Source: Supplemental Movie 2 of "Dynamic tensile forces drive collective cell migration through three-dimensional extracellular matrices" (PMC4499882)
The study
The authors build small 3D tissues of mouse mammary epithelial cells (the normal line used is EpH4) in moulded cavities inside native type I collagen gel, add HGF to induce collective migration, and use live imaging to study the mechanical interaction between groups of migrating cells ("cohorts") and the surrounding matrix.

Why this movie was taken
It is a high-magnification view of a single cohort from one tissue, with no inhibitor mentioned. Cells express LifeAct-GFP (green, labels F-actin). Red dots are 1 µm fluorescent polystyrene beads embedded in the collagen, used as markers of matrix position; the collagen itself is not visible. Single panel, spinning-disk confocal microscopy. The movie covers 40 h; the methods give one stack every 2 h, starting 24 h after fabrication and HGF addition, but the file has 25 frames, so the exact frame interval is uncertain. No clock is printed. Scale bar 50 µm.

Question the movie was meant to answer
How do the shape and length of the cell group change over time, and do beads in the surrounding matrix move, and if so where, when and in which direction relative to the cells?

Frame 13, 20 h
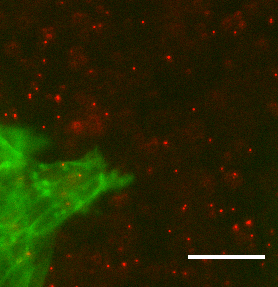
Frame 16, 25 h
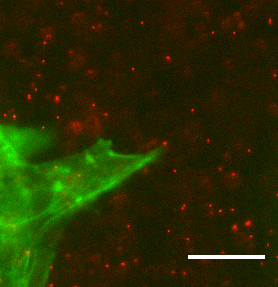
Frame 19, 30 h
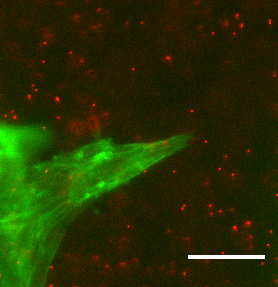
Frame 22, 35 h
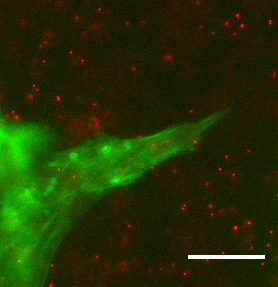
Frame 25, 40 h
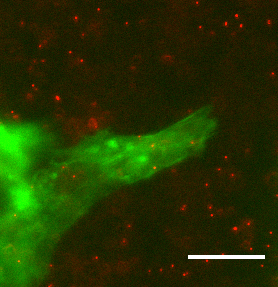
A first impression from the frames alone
Front and rear beads converge in the same interval, as if the front group contracts along its whole length and pulls matrix inward from both ends. Seen: between about 32 and 33 h the bead by the leading prong moves roughly 7 µm rearward, while the neck bead moves about 5-6 µm forward. A curved F-actin arc becomes clear at the rear of the front group in the same frame. The notes report these as separate events (front traction, base release). Established: a contractile cell or chain anchored at both ends acts as a force dipole and draws matrix in from each end. Inference: the front group may contract as one unit between a front grip and a rear grip, which would make it a partly autonomous mechanical module and not just a leader hauling a passive tail. Alternatives: the neck bead recoils from earlier rearward strain, or it rides on a cell.

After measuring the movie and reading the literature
Converging beads: front pull plus rear bead's return
Two marker beads at opposite ends of one invading cell group do move toward each other in the same interval, but the rear bead is returning to where it started while the group gets longer, so this one pair does not show that the group contracts as a unit.

The question was whether the front part of an invading mammary cell group contracts as one unit and draws collagen in from both ends. The causes proposed here, by the first reader or by me, cannot be tested in this movie: it has no fibre image, no myosin label and only about one frame per 2 h.

The observation is right, for one pair of beads in one cohort. Between frames 20 and 21 the front bead moved 7.3 um rearward and the neck bead 5.1 um forward, against 99% noise of 0.8 um.

The interpretation is not supported. The neck bead sat nearly still to frame 15, moved about 10 um rearward over three intervals, then came back to within about 1 um of its axial start. Its return began one interval before the large front step. The tip advanced about 12 um as the beads converged, and F-actin texture moved forward, more at the front: the group stretched. A spot about 8 um ahead of the neck bead moved only 0.8 um, so the motion is local. In the next interval both beads moved outward. The arc has look-alikes at frames 14-15, 17 and 23.

The likeliest account (about 60%) is front traction coinciding with the return of matrix that had been displaced rearward at the neck. Of 10 tracked beads within 5 um of the cohort's path, 3 made an out-and-back trip, two of them large; of 35 farther away, none did.

Several results go against this. Front and neck steps are anticorrelated late in the movie (rho -0.60, p 0.07), which a coupled group would give. The front bead was already creeping rearward from about frame 15. Two interior spots ended about 2 um forward with no earlier rearward excursion, though some beads outside the cohort also ended 1.1-1.9 um forward. In Movie 1 only 1 of 202 near beads made a round trip. Carriage by a cell is not excluded, because the F-actin matching is noisy.

The source paper already says the cohort pulls and then releases its grip. Figure 2 shows this cohort but draws no neck bead and stops at 38 h, which matches frame 20 at 2 h spacing. Figures 4, 5 and S3 show other tissues. Pull-and-relax bead cycles are documented in mammary organoid branches and two pinching dipoles in single fibroblasts. What is left as new is a large round trip of one neck bead, a small addition to known behaviour.

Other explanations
Front group contracting as one unit, gripping at both ends: about 18%. For: inward steps >2 um in 2 of 24 intervals and late anticorrelation (p 0.07). Against: outward at 21->22, steep drop from +5.1 to +0.8 um over ~8 um, still middle, lengthening group, no clear overshoot of the neck bead.
Neck bead carried on or in a cell: about 15%. For: it overlies green from about frame 12 and local F-actin moves +3 um in 20->21. Against: over frames 14-25 bead and local F-actin steps do not correlate (rho -0.02 or -0.45 by window size, both n.s.), and at 15->16 they differ in sign. Block matching is noisy (the front-centre value at 21->22 is -7.6 um), so this is not excluded.
Focus or z shift read as motion: about 5%. Far-bead brightness dips at frames 21-22 (61, 56 versus 71-83 in frames 1-20), but both key beads stay sharp at frames 20 and 21.
Drift: excluded for this step.

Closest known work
Nearest opened besides the source: PMC8115695 (passages). Human mammary organoid branches in collagen; beads are pulled toward the branch and then relax outward in hour-scale periods, relaxation coinciding with outward cell motion, branch length back-and-forth. Same: reversible bead motion and relaxation during advance. Differs: beads ahead of branches, mostly plastic matrix. Left as new here: only a large round trip of a bead at the NECK of an EpH4 cohort (one bead) and one mid-edge bead.
PMC4499882 (source, opened): pull and release stated for this movie; no neck bead.
PMC9395190 (passages): single fibroblasts pinch matrix by two dipoles beside the nucleus; resembles the proposed reading but single-cell, 1 min sampling.
PMC10760762 (passages): greater traction by leaders than followers.
PMC12822358 (abstract only): rear-directed supracellular contractility in neural crest clusters.

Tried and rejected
Automatic tracking lost the neck bead and mis-assigned the front bead at large steps; both were re-seeded by eye (18 -> 22), so those two tracks depend on manual identity. Cell-carriage test: no correlation, noisy. F-actin shortening test: it moves forward and stretches at 20->21, but the same measure is erratic at other intervals. Coincidence test over all intervals: leaning to opposed steps, p 0.07. Systematic near/far bead count: 3 of 10 versus 0 of 35; 1 of 19 beads >25 um away showed a rearward excursion >2 um that I did not check by eye. Movie 1: 1 of 202. Five literature searches found no two-ended pulling by the front unit of an epithelial cohort.

